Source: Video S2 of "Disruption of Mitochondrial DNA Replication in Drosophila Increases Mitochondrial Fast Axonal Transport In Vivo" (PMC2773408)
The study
The authors use Drosophila larvae with mutations in the subunits of DNA polymerase gamma, the enzyme that replicates mitochondrial DNA, and examine mitochondria and axonal transport in muscles and nerves.

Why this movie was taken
It shows the catalytic-subunit mutant (tam3/tam9); a separate movie shows the control. Mitochondria carry a GFP targeted to them (UAS-mtGFP) driven by D42-Gal4, mainly in motor neurons; they appear white on black. A crawling third-instar larva was anaesthetised with chloroform and imaged intact on a swept-field confocal microscope, 60X oil objective, at 25°C. Single optical plane, one frame every 2 s, played at 15X. The strip is a medial segmental nerve close to the ventral nerve cord, lying horizontally. The movie opens with a title card; a clock in seconds is printed at top left and the last frame reads 156 sec. No scale bar is visible in the frames supplied, and which end faces the cell bodies is not stated.

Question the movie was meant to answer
How do mitochondria behave along the axons of this mutant nerve: which move, in which directions, how often and how fast?

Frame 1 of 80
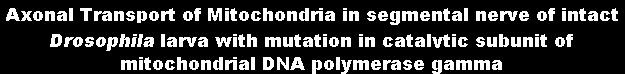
A larval segmental nerve bundles the axons of motor neurons, whose cell bodies sit in the ventral nerve cord, with sensory axons and wrapping glia. Motor axons run far to the body-wall muscles, and their terminals depend on mitochondria delivered along the way. In other work on fly axons, microtubules point their plus ends toward the terminal; kinesin-1, linked through Milton and Miro, carries mitochondria outward, dynein returns them, and many stay parked as local sources of ATP and calcium buffering.

The tam mutations hit the catalytic subunit of polymerase gamma, so mitochondrial DNA, which encodes core respiratory-chain subunits, should be poorly maintained. Mitochondria could then be fewer, or move less if ATP or membrane potential falls; alternatively, transport could persist on glycolytic ATP. The mtGFP is nuclear-encoded, so organelles can be labelled without intact mitochondrial DNA, although its import normally needs membrane potential. D42-Gal4 restricts the label mainly to motor neurons, so movement reports mostly their traffic, and two opposite directions should reflect the two motors, though which is outward is not given here.

The nerve's state cannot be judged yet: this frame is only the title card naming the mutant, with no axon or mitochondrion visible.

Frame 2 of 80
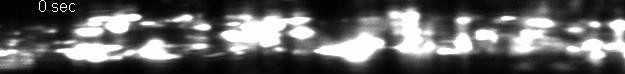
The mutant's motor axons still contain many mitochondria near the ventral nerve cord. mtGFP fills organelles along the whole visible stretch of nerve, so polymerase gamma loss has not emptied these axons. It also suggests that the mitochondria had enough membrane potential to import the reporter when it was made, though GFP is stable and need not report their present potential.

The mitochondria are spread unevenly: small round or short organelles, many elongated along the axons, lie between much larger bright masses. Those masses could be parked mitochondria grouped within one axon, neighbours overlapping across several axons, or organelles held up in a swelling. Saturated signal merges adjacent mitochondria, so neither their number nor any enlargement can be judged, and the control is not shown here.

This is the first view of the nerve, at 0 s, so it cannot yet separate moving from stationary mitochondria; small organelles in the gaps will be the easiest to follow.

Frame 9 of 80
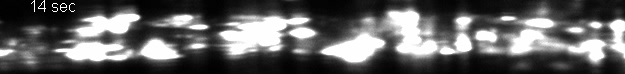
Motors carry mitochondria both ways in the mutant axons, while most of the population stays parked. In the upper lanes, between 12 and 14 s, a small mitochondrion emerges beside a stationary one and shifts roughly its own length or more toward the clock, drawing up against the next parked one. Earlier, another probably leaves the tapering tip of a large mass, which shortens as a separate organelle brightens just beyond it. A small organelle also closes the gap to a neighbouring cluster within the first 4-6 s.

The opposite direction shows best in the lowest lane, between the lower half of the double cluster near the clock and the next parked mass. A small mitochondrion there moves away from the clock and joins that mass by about 8 s, and a second lies behind it on the same path at 12-14 s. Two directions suggest that both kinesin-1 and dynein still have enough ATP to work, but the nerve's orientation does not say which motor goes which way.

The large masses barely change over 14 s, consistent with docked or held-up mitochondria. Organelles could cross within them unseen because the signal is saturated, so this interval probably underestimates motility.

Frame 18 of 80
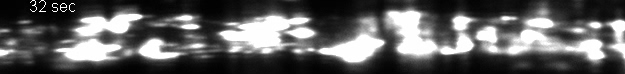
Motors move mitochondria through the gaps between parked organelles, and one parked mass both receives and loses members. Between 18 and 22 s an elongated mitochondrion brightens in the gap beside the double cluster nearest the clock, slides toward that cluster and is gone by 26 s, having merged into its signal or left the plane. A fainter one in a neighbouring lane goes the same way, covering about half the width of the parked mass below it in 4 s. Adjacent mitochondria hold still, which fits motor-driven transport better than drift.

That parked mass gains a small mitochondrion from beneath the double cluster at 16-20 s. On its other side, organelles move away from the clock along the lowest lane from about 20 s, as the mass's far flank hollows out by 26 s and stays so. The faint, thin mitochondria lining the axons beyond it by 28-32 s are probably these departures. They advance slowly, roughly a third as fast as the organelles coming the other way. In the sparse stretch at the near end of the nerve, another mitochondrion enters after 22 s and also heads away from the clock's edge, toward the double cluster.

Most large masses keep their outlines, so steady traffic runs past a parked majority. Without orientation, the motors cannot be assigned.

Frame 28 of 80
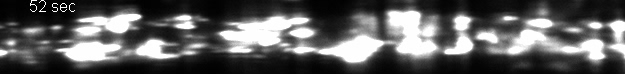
Motors carry a mitochondrion past two parked groups without stopping for long. It appears as a small organelle on the far side of the cluster beside the upright pair at 28-30 s, overlaps that cluster as a bump at 32-40 s, and reaches the upper mass of the pair at 42 s. That mass bulges on its far side at 46-48 s and is compact again by 52 s, when signal brightens at the next large mass. The cluster returns to its earlier shape, so the organelle probably passed over it, perhaps in an adjacent axon, and was not one of its members.

In the sparse stretch beside the double cluster, two mitochondria moving in opposite directions pass each other at about 44-48 s. One advances steadily toward the cluster from 32 s, the other slides out from it, good evidence that both motors work. A small bead also appears at 42 s beyond the mid-nerve cluster and creeps toward the clock, joining a parked pair by 52 s.

Movement the other way is slower. A thin mitochondrion draws out of the mid-nerve cluster at 32-34 s and reaches the large tapering mass by about 50 s, and others creep along the lowest lane. Most mitochondria stay put, and without a scale bar absolute speeds cannot be read.

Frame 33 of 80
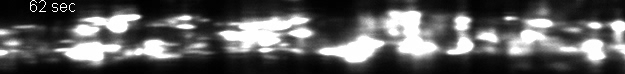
Motors in these mutant axons carry mitochondria both ways within neighbouring lanes. In the sparse stretch just beyond the double cluster near the clock, one mitochondrion travels away from that cluster from 52 to 62 s. A short one slips into the cluster at 52-56 s, and a thinner, longer one enters in an adjacent lane at 54 s and heads toward it, passing the first side by side at 58 s. Their similar, nearly continuous paces suggest that both kinesin-1 and dynein still have enough ATP, though which motor goes which way remains unknown.

A third, smaller mitochondrion moves away from the cluster, catches a nearly stationary one at 58-60 s and is indistinguishable from it by 62 s. It may have docked, fused or simply overlapped. Its path leads back through the gap between parked groups to the mid-nerve cluster, about a third of the visible nerve in one minute, so single runs can be long.

A faint mitochondrion also crosses above the large tapering mass toward the clock. The tall mid-nerve mass opens a dark gap at 60-62 s, just after the traveller from the upright pair arrived there, so its members probably shifted or left focus. Most other masses hold still while motors work in neighbouring lanes.

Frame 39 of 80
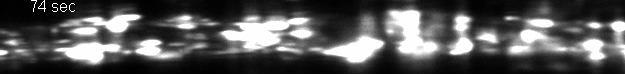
Both directions of transport continue in the mutant axons, and the clearest run shows that pace can change mid-journey. In the sparse stretch beside the double cluster near the clock, an elongated mitochondrion barely advances from 62 to 64 s, then speeds up and covers up to about half its own length every 2 s from 66 to 72 s. By 74 s it overlaps the cluster's upper edge. A pause-and-run pattern like this could reflect motors briefly stalling or switching tracks, though neither can be seen here.

As it arrives, a much smaller mitochondrion draws out of the cluster at 70 s, separates by 72 s and continues the opposite way, dimming at 74 s. Both travel past short neighbours that hardly move, so activity differs between individual organelles, not just along the nerve.

Along the lowest lane, below the mid-nerve cluster, a thin mitochondrion keeps creeping away from the clock, only about its own length in these 12 s. It continues the slow stream that began at the hollowed parked mass. Most masses elsewhere keep their outlines. The parked mass below opens internally at 74 s, possibly a rearrangement, but one frame cannot establish it.

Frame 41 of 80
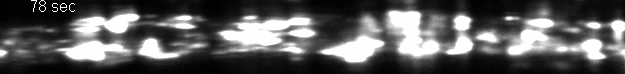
Motors start a new run: a small mitochondrion at the near flank of the tall mid-nerve mass pulls away at 76-78 s and crosses the dark gap toward the large tapering mass. Signal had stood in that mass since another traveller reached it at about 56-60 s, so this may be the same organelle released after a pause, though the saturated mass hides its identity.

Elsewhere the shifts are short. At the outer flank of the cluster near the clock, the trailing end of a faint, elongated mitochondrion draws steadily inward at each step, while the tip of the oval neighbour beneath it hardly moves. Such independent sliding favours motor pulling over drift of the nerve. In the smaller parked group along the lower side of the nerve, the dark gap between its two lobes closes by 78 s, so the gap seen at 74 s may have been only transient.

Beyond the mid-nerve cluster, a short mitochondrion creeps slightly toward the large tapering mass, as expected of the slow traffic in this lane. The largest masses otherwise hold their outlines, so most of the population stays parked.

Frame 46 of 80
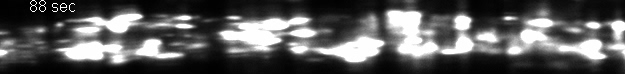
Motors carry the mitochondrion that left the tall mid-nerve mass on toward the clock: it passes the blurred patch above the large tapering mass at 80-82 s and crosses the next gap to the mid-nerve cluster. It covers about its own length every 2 s, slightly unevenly, and reaches the oval organelle at the cluster's edge by 88 s, overlapping or joining it. Above that cluster, another slides toward the clock from 78 to 84 s, then stops; a pause after a run, as seen earlier, could be docking or a stalled motor.

From 84 s, signal brightens at the tip of the tapering mass and bridges it to a neighbouring organelle by 88 s, probably because a mitochondrion is stretching or being drawn out. That neighbour's trailing end shortens toward the bridge, which fits the slow stream in the lowest lane, moving away from the clock and now reaching the tapering mass.

The two fast runs go one way and the slow stream goes the other, so direction and pace appear linked here. Most masses stay parked, and organelles entering the focal plane could explain the brightening beneath the cluster near the clock.

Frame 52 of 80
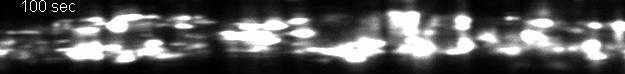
Motors restart a mitochondrion that had paused above the mid-nerve cluster, showing that pauses can be brief and parked neighbours need not block traffic. It hesitates until 90 s, then heads toward the double cluster near the clock at roughly its own length per 2 s, reaching an oval neighbour by 94 s. It overlaps this neighbour at 96 s, signal emerges on the far side at 98 s, and the cluster's upper tip is extended by 100 s. Probably one organelle slid past, perhaps in an adjacent axon. A thinner mitochondrion follows from 96 s.

Toward the far end of the nerve, another probably leaves a parked mass the same way, overlapping a bead by 96-98 s.

Movement away from the clock continues at a slower pace. A thin mitochondrion enters the sparse stretch at the near end by 88-90 s and is well inside it by 100 s, heading for the double cluster. The organelle bridged to the large tapering mass is drawn into it by 100 s. The bead beneath the double cluster holds until 96 s, then shifts and broadens away from the clock, so some parked mitochondria can be remobilised. Most masses remain still.

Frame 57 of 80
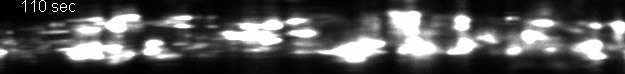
Motors keep working in both directions in the mutant axons, now with a sustained run away from the clock's edge. On the outer flank of the double cluster near the clock, a thin mitochondrion advances toward that cluster at every step from 100 to 110 s, covering roughly its own length in 10 s. Most neighbours barely move, so this is probably slow motor-driven transport rather than drift of the nerve.

On the cluster's inner side, the extension formed by the mitochondrion that ran past the oval pair persists to 102 s, then shortens by 104-106 s. The organelle was probably drawn farther into the cluster. From the oval pair, a thinner mitochondrion starts the other way, toward the mid-nerve cluster, after about 102 s, while blurred signal beside the pair lingers, perhaps a following mitochondrion pausing there.

In the lower lane, the broadened bead beneath the double cluster touches the next parked group at about 100-106 s, then draws back toward the clock and is separate by 108-110 s. The same organelle probably advanced and reversed, which would mean one motor giving way to the other, although a change of focus could contribute. The largest masses stay put.

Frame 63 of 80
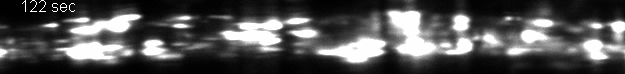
Motors run both ways at once in the mutant axons, with the double cluster near the clock both receiving and releasing mitochondria. The thin mitochondrion approaching it reaches the oval organelle by 112-114 s, and its trailing end is drawn in by 122 s. Above them, another creeps outward at each step; at 120 s a small mitochondrion separates beside it and covers about its own length by 122 s, overlapping a faint, nearly stationary bead. Slow and fast outward movers only a lane apart suggest that pace depends on the individual organelle or axon.

The organelle that had lingered beside the oval pair probably resumes its run, entering the cluster between 114 and 120 s. From that same pair, a thin mitochondrion slides the opposite way and is detached by 122 s.

The large tapering mass draws in its thin extension from 118 s, strengthening the earlier sign of movement into it. Most other masses remain parked.

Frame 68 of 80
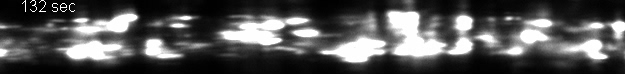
Motors complete an outward run from the double cluster near the clock. The small mitochondrion released earlier passes the faint bead by 124 s, leaving it behind, so these two had overlapped rather than fused. It advances about its own length or more from 122 to 124 s, then more slowly, reaching the edge of view by 128 s. Behind it, the oval organelle grows a thin outward tail, a small piece separates by 130 s, and the oval is dimmer by 132 s, probably because a member left, although focus loss may contribute.

Beyond the large tapering mass, two mitochondria cross between parked groups in opposite directions. One extends from the tapering mass's lower lobe, away from the clock, reaches furthest at 128 s and bridges to the next mass at 130 s. The other starts in the small parked group on that mass's far side. It stands free of the group at 122 s, falls back against it by 124-126 s, then extends again at 128-130 s. By 132 s that group's upper lobe has gone and the mass's far flank has lengthened, so the organelle probably crossed toward the clock. A failed start followed by a completed one suggests opposing motors or a tether competing. Most other masses stay parked.

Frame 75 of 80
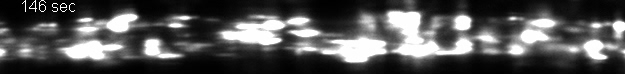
Motors drive departures from and arrivals toward the double cluster near the clock at the same time. Two elongated mitochondria in neighbouring lanes slide away from the cluster at 132-138 s, dimming as they go. Another, faint and elongated, lies at the edge of view from 132-134 s, starts toward the cluster by 138 s, passes the last of them and overlaps a parked bead by 144-146 s. Beneath it, thinner organelles leave the cluster after 140 s. The arrival is probably new; one of the earlier departures reversing cannot be excluded, and would mean one motor taking over from the other. The bead itself has not moved.

The mass beyond the large tapering one retracts its far flank by 136 s, as expected if the mitochondrion it received moved on inside it. At 140 s a thin link then reaches from it to the tapering mass's upper lobe, and by 146 s a tip pushes out of the tapering mass on the side facing the clock. Steady timing suggests one organelle crossing both masses. A second link, lower down, joins the same mass to the small group beyond at 142-146 s, probably the slower organelle that crossed from the tapering mass, still moving away from the clock. Most large masses stay parked.

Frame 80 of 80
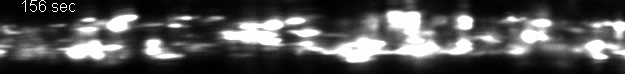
Motors are still carrying mitochondria past parked groups as the recording ends. The elongated mitochondrion whose tip showed at 146 s is free of the large tapering mass by 148 s and heads toward the mid-nerve cluster. It probably crossed that mass, since signal had bridged to the mass's far side at 140 s. It covers roughly half its length per 2 s at first, then slows from 150 s and overlaps a small parked group by 156 s. Slowing just before another group could mean motors disengaging or Miro- or anchor-mediated docking, but neither is visible.

Above the mid-nerve cluster, a fainter mitochondrion slides the same way, clearing the cluster by 154-156 s. Outside the double cluster near the clock, one mitochondrion stalls short of it from 150 s, while a bead, probably the one parked there for about a minute, runs outward from 148-150 s and nears the edge of view by 156 s. Its start just as another organelle reached it could be chance or an exchange.

Over 156 s, these mutant axons kept continual, bidirectional, stop-and-go transport past large masses that stayed parked. Losing polymerase gamma function has therefore not abolished motor activity; whether it changes traffic needs the control, and assigning direction needs the nerve's orientation.

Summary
Motor axons supply distant terminals by moving mitochondria along microtubules; in other work, kinesin-1 with Milton and Miro carries them outward and dynein returns them, while many stay docked (PMC3291531). In these polymerase gamma mutant axons, mtGFP-labelled mitochondria remain plentiful. Most of the signal sits in large masses that keep their positions from 0 to 156 s, but traffic past them is continual and goes both ways from the first seconds. Movers toward the clock are fast: one covers about a third of the visible nerve between 4 and 62 s, and others run past parked groups at 28-56, 76-92, 90-100 and 130-156 s. Movers the other way are slower, notably a stream creeping along the lowest lane from about 20 s to the end. Opposite movers pass at about 46, 58 and 138-140 s, so probably both motors work. Some pause, restart or reverse. Transport therefore persists, presumably on residual respiration or glycolytic ATP.

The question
Largely answered for this nerve. Most mitochondria are stationary; the rest move both ways. An automated count of traced runs gives about eight passages of an average point in 156 s, roughly half in each direction, a minimum because saturated masses and the single plane hide others. Fast movers toward the clock cover about half to one body length per 2 s; movers away from it typically take 6 to 20 s per length. If each is 1-2 µm long, which is my assumption, that is roughly 0.25-1 and 0.05-0.3 µm/s; wild-type larval averages elsewhere are 0.23 outward and 0.28 inward (PMC4705540). The same count in the control movie gives about four to five passages, also both ways, so this mutant nerve shows no loss of traffic and perhaps more. One nerve each, with different brightness, fading and probably numbers of labelled axons, cannot prove an increase. Without a scale or orientation, true speeds and anterograde or retrograde cannot be assigned.

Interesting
1. Several apparent releases from parked groups are probably passages: an organelle enters one side and leaves the other (28-52, 140-148 s). Others look like true starts, such as a bead parked for about a minute that runs off at 148-150 s. Photoactivating mtGFP in one group, with single-axon labelling, would separate transit from release.

2. Traffic toward the clock is about two to three times as fast as traffic away from it. Two motors with different speeds would explain this, and the wild-type averages above weakly hint that the faster direction is inward; both are guesses. Marking the ventral nerve cord end, or slowing dynein, would test it.

3. Mitochondria hesitate beside parked ones, and a few appear to reverse or fail to leave (98-114, 122-132 s). Miro- or syntaphilin-like anchoring, opposing motors, local calcium or crowding could hold them; chance pausing is equally possible. Mapping pauses against parked positions, with calcium imaging and Miro mutants, would help. The thin links between masses at 130-146 s coincide with crossings, so they need not mean fusion; photobleaching for matrix continuity would tell.

